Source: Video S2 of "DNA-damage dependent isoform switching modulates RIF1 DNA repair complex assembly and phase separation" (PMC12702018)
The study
The authors compare two splice forms of human RIF1, Long (RIF1-L) and Short (RIF1-S), which differ by a 26-amino-acid Ser/Lys-rich stretch in the carboxyl-terminal domain (CTD). They test how each form behaves in cells, partly by expressing the CTD alone with a GFP tag.

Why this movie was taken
It is part of the basic description of the CTD in living cells. Green is GFP fused to the Short form of the CTD (RIF1 CTD-S); the authors call the green nuclear assemblies anisosomes. The cells are most likely transiently transfected U-2 OS (human osteosarcoma); the video legend does not name the line. Single panel: a three-dimensional reconstruction from 7 optical sections 2 µm apart, taken every 10.7 s for 311 s in total. The box axes are marked in µm (x and y ticks every 20 µm). No nuclear stain or clock is visible in the frames checked. No drug treatment is mentioned.

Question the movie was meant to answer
How do the green assemblies behave over about five minutes, in number, size, shape and position?

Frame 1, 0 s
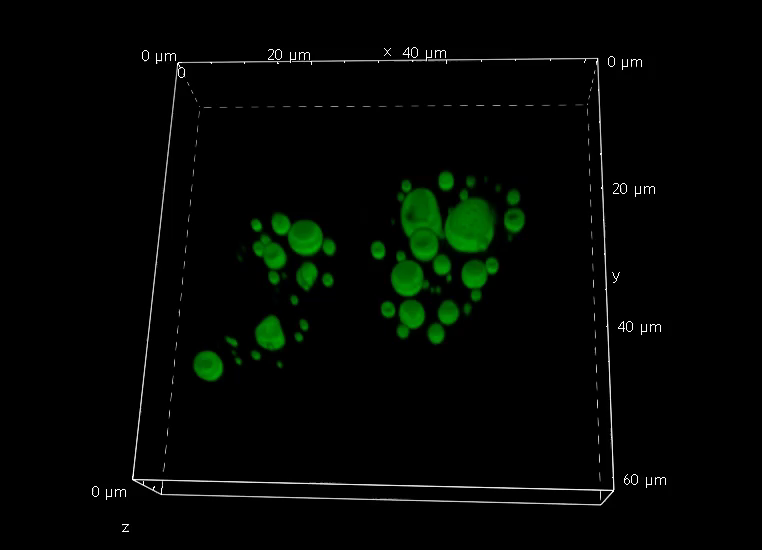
RIF1 normally works on chromatin, where it helps set replication timing and protect stalled forks and broken DNA. Its CTD contributes protein phosphatase 1 and DNA binding. Here the cells express only the Short CTD fused to GFP, without the 26-residue Ser/Lys-rich stretch and the rest of RIF1, so the movie probes how this fragment assembles, not full RIF1 function.

The CTD-S is already condensed into many separate bodies in two groups, each about 20–25 µm across and so probably two neighbouring nuclei, though no DNA stain marks their edges. Sizes run from under 1 µm to about 8 µm, and most bodies are rounded, as expected if surface tension shapes a liquid-like material. The space between them is nearly dark, so most visible GFP is in the assemblies, although the display threshold could hide a dilute pool.

"Anisosome" in TDP-43 work means a shell around a distinct, Hsp70-rich core (PMC12688062). A droplet about 3.5 µm across at the outer rim of the larger group has a dim pocket at roughly 40% of its edge brightness, and the large elongated body has one too. These could be such cores: sections 2 µm apart leave that tentative, but the study's single-plane recording of CTD-S shows clear rings with dim centres. The elongated body also meets a smaller sphere at its edge. The tests are whether touching bodies merge and round up, and whether the cores last.

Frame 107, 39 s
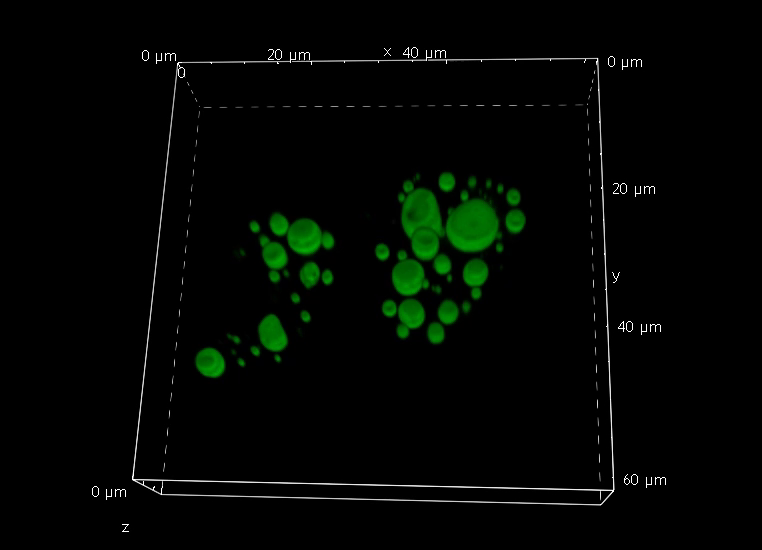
The CTD-S assemblies behave as liquid droplets: at least one pair in the larger group has fused. A sphere nearly 4 µm across and its roughly 2 µm neighbour become one tilted, elongated body by 7 s, and by 19 s that body is nearly round. Surface tension probably drives this, pulling the shared material into the shape with least surface within about 10–20 s. A solid aggregate would stay stuck as two lobes. In the smaller group, a little body beside a sphere also vanishes by 7 s, probably absorbed, and a larger irregular body smooths into an oval.

The rim droplet with the dim pocket fills in by 17 s. Its interior becomes nearly even and its outline shrinks by about 14% in area while its centre stays put. It has probably lost its core, by mixing or by release to the outside, and closed up around the space; the same droplet tilting in depth is less likely.

Contact alone is not enough for fusion, because the elongated body and the sphere at its edge keep a sharp border throughout. They may only overlap in depth, or something at their surfaces, perhaps chromatin, may hold them apart. Most other bodies barely move, suggesting the nuclear interior confines them.

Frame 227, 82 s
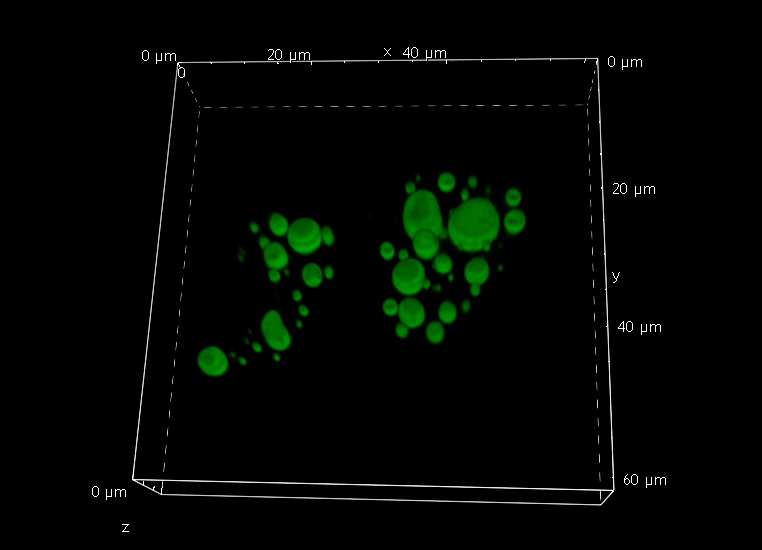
The CTD-S droplets remain fluid inside as well as at their surfaces. The rim droplet that filled in now regains small dim pockets from about 50 s, and the smaller droplet beside it gains a dim centre while growing. At 82 s the sphere of the bordered pair does the opposite: its dim patch, present since 0 s, is gone and the sphere is slightly narrower. Core loss with shrinkage has now occurred in two droplets at different times, so shared drift in depth is an unlikely cause.

In the smaller group, a body about 3 µm across loses its pointed end by 53 s and becomes a smooth oval, as surface tension would predict. The larger oval that smoothed earlier now lengthens slowly to about 6–7 µm and gains a shallow waist by 82 s. It may be joining a droplet above or below it, or being squeezed by chromatin or the nuclear edge; the coarse depth sampling cannot say which.

In the larger group, a tiny body beside the elongated one is gone by 60 s, perhaps absorbed, and others near the rim fade and could simply have drifted between sections. The bordered pair still keeps its border after 80 s, so overlap in depth or a barrier to contact seems more likely than slow fusion. Most larger droplets keep their place.

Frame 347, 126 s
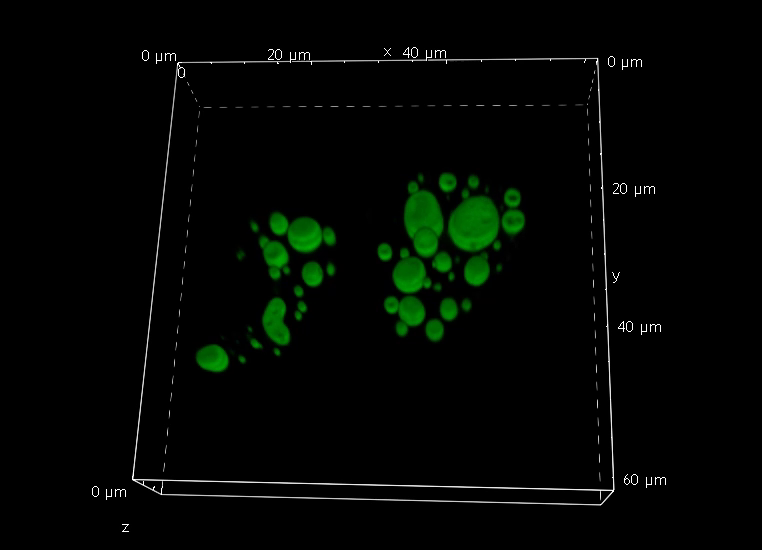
The CTD-S droplets keep fusing. In the larger group, a body nearly 4 µm across takes up the roughly 1.5 µm droplet at its edge by 97 s and stays a single smooth body, with no lobe left behind. The speed matches the first fusion and again points to liquid-like material, although a droplet this small could also have moved out of view in depth. At the rim, the refilled droplet now holds two dim pockets side by side and swells, and its smaller neighbour's single core darkens and widens, so less GFP-rich material is collecting inside both.

In the smaller group, something is deforming the droplets faster than surface tension can round them. The waisted body bends into a bean about 7 µm long, its upper end extending by 1–2 µm. The nearly round outermost droplet flattens into an oval by 118 s. Both lie in the same part of the group, so the nucleus may be moving or changing shape there and pressing chromatin or its envelope against them; elsewhere, deformed chromatin does reshape embedded condensates (PMC11574006). Merging with a droplet at another depth could look similar. The bordered pair in the larger group still has not merged, which favours overlap in depth or a barrier.

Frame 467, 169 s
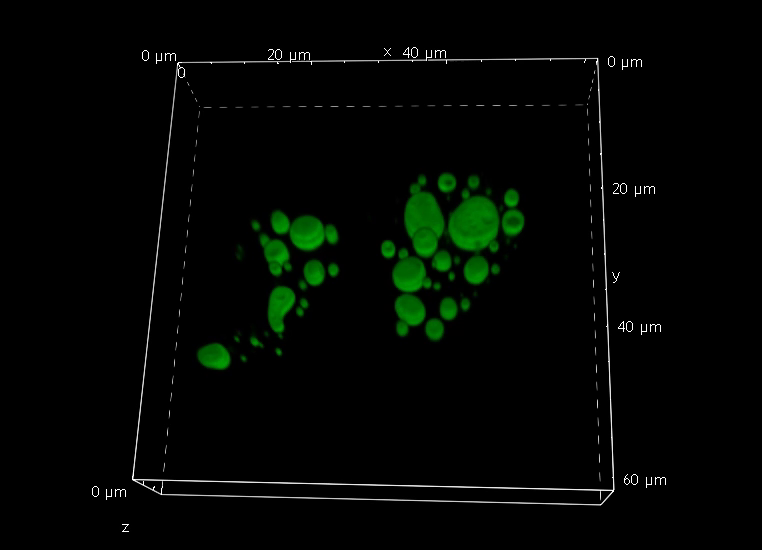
The CTD-S droplets fuse again, and this fusion separates waiting from merging. In the larger group, a droplet about 2 µm across sits against a 4 µm neighbour from 126 to 162 s, then by 169 s the two are one smooth oval, stretched toward where the small one was. Once joined, the material flows together within seconds, so the slow step is probably making real contact, perhaps because chromatin or a thin layer of nucleoplasm lies between them. The bordered pair could be in the same waiting state, though overlap in depth remains possible.

Cores merge too. The rim droplet's two pockets join into one dim core nearly 2 µm across, so it now looks like a ring. Its smaller ringed neighbour instead loses its core at 169 s, turning evenly bright as its outline shrinks by about 20%. That is the third core lost.

In the smaller group, the bean stretches to about 8 µm, then becomes a teardrop by 169 s: its inner end swells to nearly 4 µm while its outer end thins, and the whole body shifts about 2 µm inward. CTD-S flows inside it, either squeezed by its surroundings or beginning to recoil. A tiny droplet now sits at the tip of the thinning tail and has probably pinched off from it. The larger group barely moves, so local deformation explains this better than whole-nucleus drift.

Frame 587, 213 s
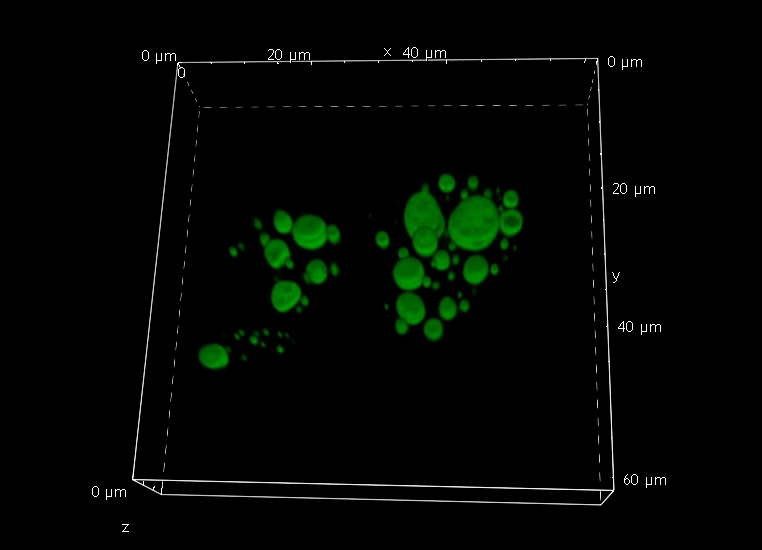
The deformed CTD-S droplet in the smaller group has now relaxed: its tail draws into the swollen inner end, so a teardrop about 7 µm long shortens to about 6 µm by 184 s and is a rounded body about 5 µm across by 206 s. The stretch was therefore reversible, as in a liquid whose surface tension wins once a constraint is released. The tiny droplet at the tail's tip stays where it was as the tail leaves, so the tail probably shed it. Other tiny droplets become visible nearby but off the tail's path; they could be newly condensed or drifting into view.

Fusion continues. In the same group, a lobe-like droplet beside a larger one lasts to 206 s and is gone by 213 s, leaving a smoother body. In the larger group, one of two tiny droplets beside the elongated body disappears by 184 s; the other closes in and forms a pointed cap on it by 213 s, probably the start of fusion. The elongated body and its sphere remain distinct.

Cores still come and go. The topmost droplet of the larger group loses its dim centre between 180 and 191 s and shrinks by about 15%, while the ringed rim droplet keeps its wide core.

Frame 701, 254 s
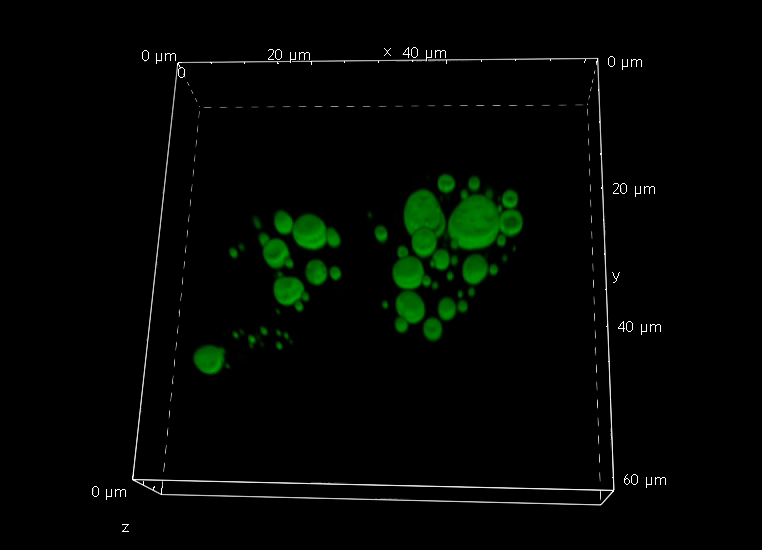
The CTD-S droplets continue to fuse, and the pointed cap flagged at 213 s follows the predicted course. It still sits on the elongated body at 220 s, but by 227 s it has been drawn in, leaving a smooth outline. In the smaller group, a lobe beside a droplet about 3 µm across is gone by 241 s and the droplet looks rounder, so it was probably absorbed too, although a move in depth could look the same.

The outermost droplet, flattened since 118 s, rounds up by 241 s, so its deformation was also reversible. It shifts nearly 1 µm outward while the recoiled former teardrop moves about as far inward. These opposite motions argue against simple drift and suggest that the nuclear interior between them is still rearranging. A tiny droplet now forms a nub on the outermost one, touching but not yet merged.

Most of the tiny droplets between them stay separate, and the bordered pair is unchanged, so coarsening still depends on local contacts.

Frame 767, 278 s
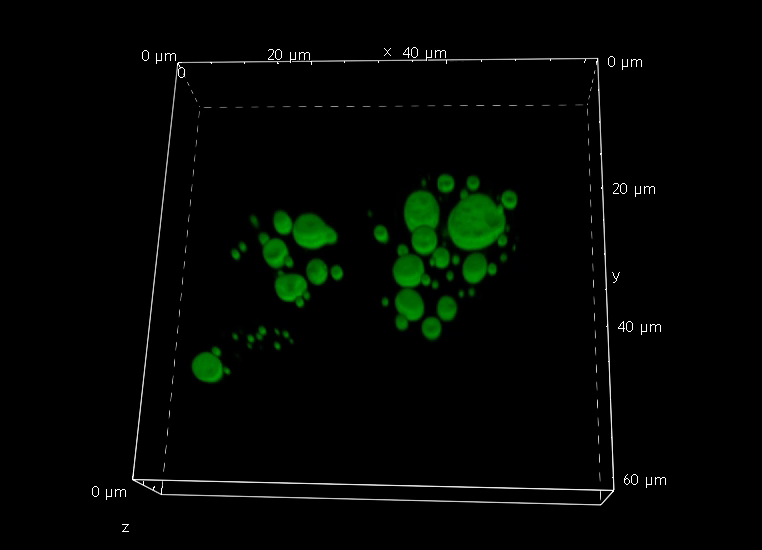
The CTD-S droplets are fusing at several sites, and even the largest body still flows. In the larger group, the ringed rim droplet, by now 3–4 µm across, rests against the largest body, shares a broad connection by 270 s, remains a blunt lobe at 274 s and is mostly drawn in by 278 s. This takes about 10–20 s, as surface tension in a viscous liquid would predict.

The droplet brings its core with it. The dim centre it has held for over 100 s, at about half the brightness of its edge, is still visible at 278 s as a dim patch inside the merged body, near where the droplet entered. The bright shells join first, so the core seems to be a separate phase enclosed by CTD-S, although sections 2 µm apart cannot show its full shape.

In the smaller group, a droplet about 5 µm across and its neighbour keep a border until 274 s, then share a narrowing neck at 278 s, again showing a wait followed by rapid joining. Near the bordered pair, a crescent behind the elongated body disappears by 270 s, through fusion or movement in depth; the pair itself persists.

Contact can also fail: the nub on the outermost droplet separates as that droplet moves about 1 µm outward, so it had probably only touched or overlapped in depth.

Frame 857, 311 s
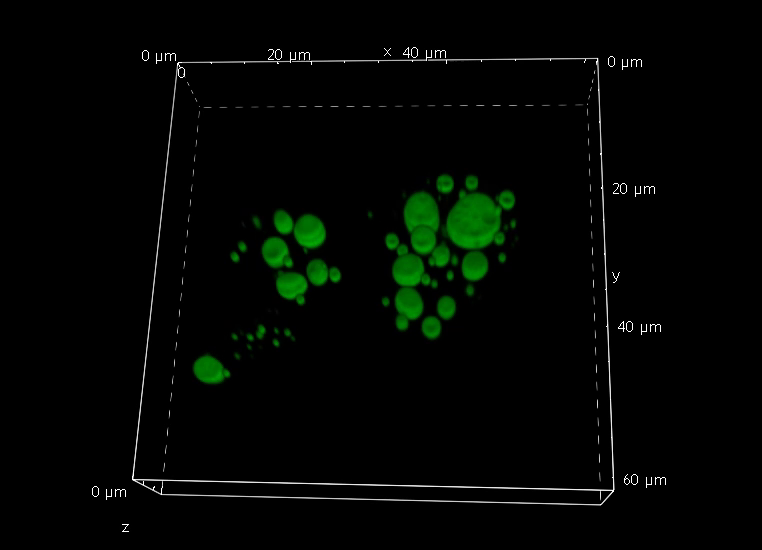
The CTD-S droplets stay liquid to the end of the movie. In the smaller group, the necked pair becomes one oval by 289 s and nearly a sphere, about 5 µm across, by 311 s: the neck vanishes quickly, and rounding takes longer. Its dim patch is gone by 300 s and its outline then shrinks by almost a fifth, below what merging the two droplets should give. It has probably released a core, as smaller droplets did earlier, though lengthening in depth could add to this. In contrast, the dim core swallowed by the largest body is still there at 311 s.

In the larger group, a droplet below the largest body gains its small neighbour as a lobe by 289 s and is round by 300 s. Two tiny droplets nearby are replaced by one larger droplet, probably by fusion, as is the loss of small droplets beside two bodies in the smaller group, though these could have moved in depth. A droplet at the inner rim of the larger group moves about 2 µm toward its neighbours, so confinement is local and some droplets can still travel into contact.

The bordered pair never merges in 311 s, leaving overlap or a barrier unresolved. Over five minutes, droplets coarsen by local fusion while most large ones hold position, and several lose dim cores or form them anew.

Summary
The Short RIF1 CTD, as a GFP fusion, is already condensed at 0 s into many bodies in two groups, probably two nuclei, and these behave as liquid droplets. Surface tension probably drives their fusion and rounding: a pair joins by 7 s and is nearly round by 19 s, touching neighbours merge at 169 s, the largest body draws in a 3–4 µm droplet around 270–278 s, and a necked pair at 278 s is nearly spherical by 311 s. Contact alone is not enough, since one bordered pair stays distinct throughout.

Several droplets have dim cores, and these change. Cores vanish while the droplets shrink at about 17, 82, 169 and 180–191 s. One droplet regains its core through small pockets that merge by about 150 s, and carries it into the largest body.

In the larger group most big droplets hold position, suggesting that the nuclear interior confines them. In the smaller group the surroundings seem to deform and move droplets. One lengthens by 82 s, bends into a bean by 126 s, stretches to about 8 µm, becomes a teardrop at 169 s and rounds up by 206 s, ending about 8 µm from its start. An outer droplet flattens at 118 s and recovers by 241 s.

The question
The movie answers the question partly. Shape and fusion are clear: assemblies are mostly rounded, and touching ones can merge and relax within about 10–35 s (0–19, 162–169 and 270–311 s), although volumes 10.7 s apart limit this timing. Sizes run from under 1 µm to about 8 µm, and the largest body's outline grows by roughly 15% in area. Size also changes without fusion: droplets swell as cores grow and lose about 14–20% of their outline when cores vanish. Most large droplets move little, with local exceptions in the smaller group (82–254 s).

Number is less certain. Fusion removes droplets, but tiny ones keep appearing: about 44 are visible at 0 s, up to 50 near 207 s and about 43 at 311 s. With sections 2 µm apart, drift in depth cannot be separated from formation or loss, and core shapes are only roughly resolved.

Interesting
First, cores empty and return. The study's single-plane recording of CTD-S shows the same cycle: a ring turns evenly bright, shrinks by about a fifth, gains small pockets and becomes a ring again. In DNA droplets, internal vacuoles grow and burst at the surface (PMC10275875), and something similar may happen here. I am fairly confident of the cycle, less of bursting, and laser light may trigger it. Labelling candidate core proteins such as Hsp70, with fast single-plane imaging at varied light dose, would test this.

Second, some droplets touch for tens of seconds, then join quickly (126–169 and 274–289 s). Chromatin may delay contact; in simulations the chromatin network slows nucleolar fusion (PMC8613291). I am moderately sure of the wait, less of its cause. Finely sectioned imaging with labelled DNA, before and after chromatin is loosened, would test this.

Third, one droplet stretches, recoils and travels about 8 µm while its neighbours move much less (0–311 s), probably shedding a tiny droplet from its tail at 169 s. Local nuclear forces may act on it. I am confident of the deformation, but its source is a guess, and other tiny droplets nearby could be new condensation or arrivals from another depth. Labelling the lamina and chromatin, disrupting actin or microtubules, and photoconverting the parent droplet would test these ideas.

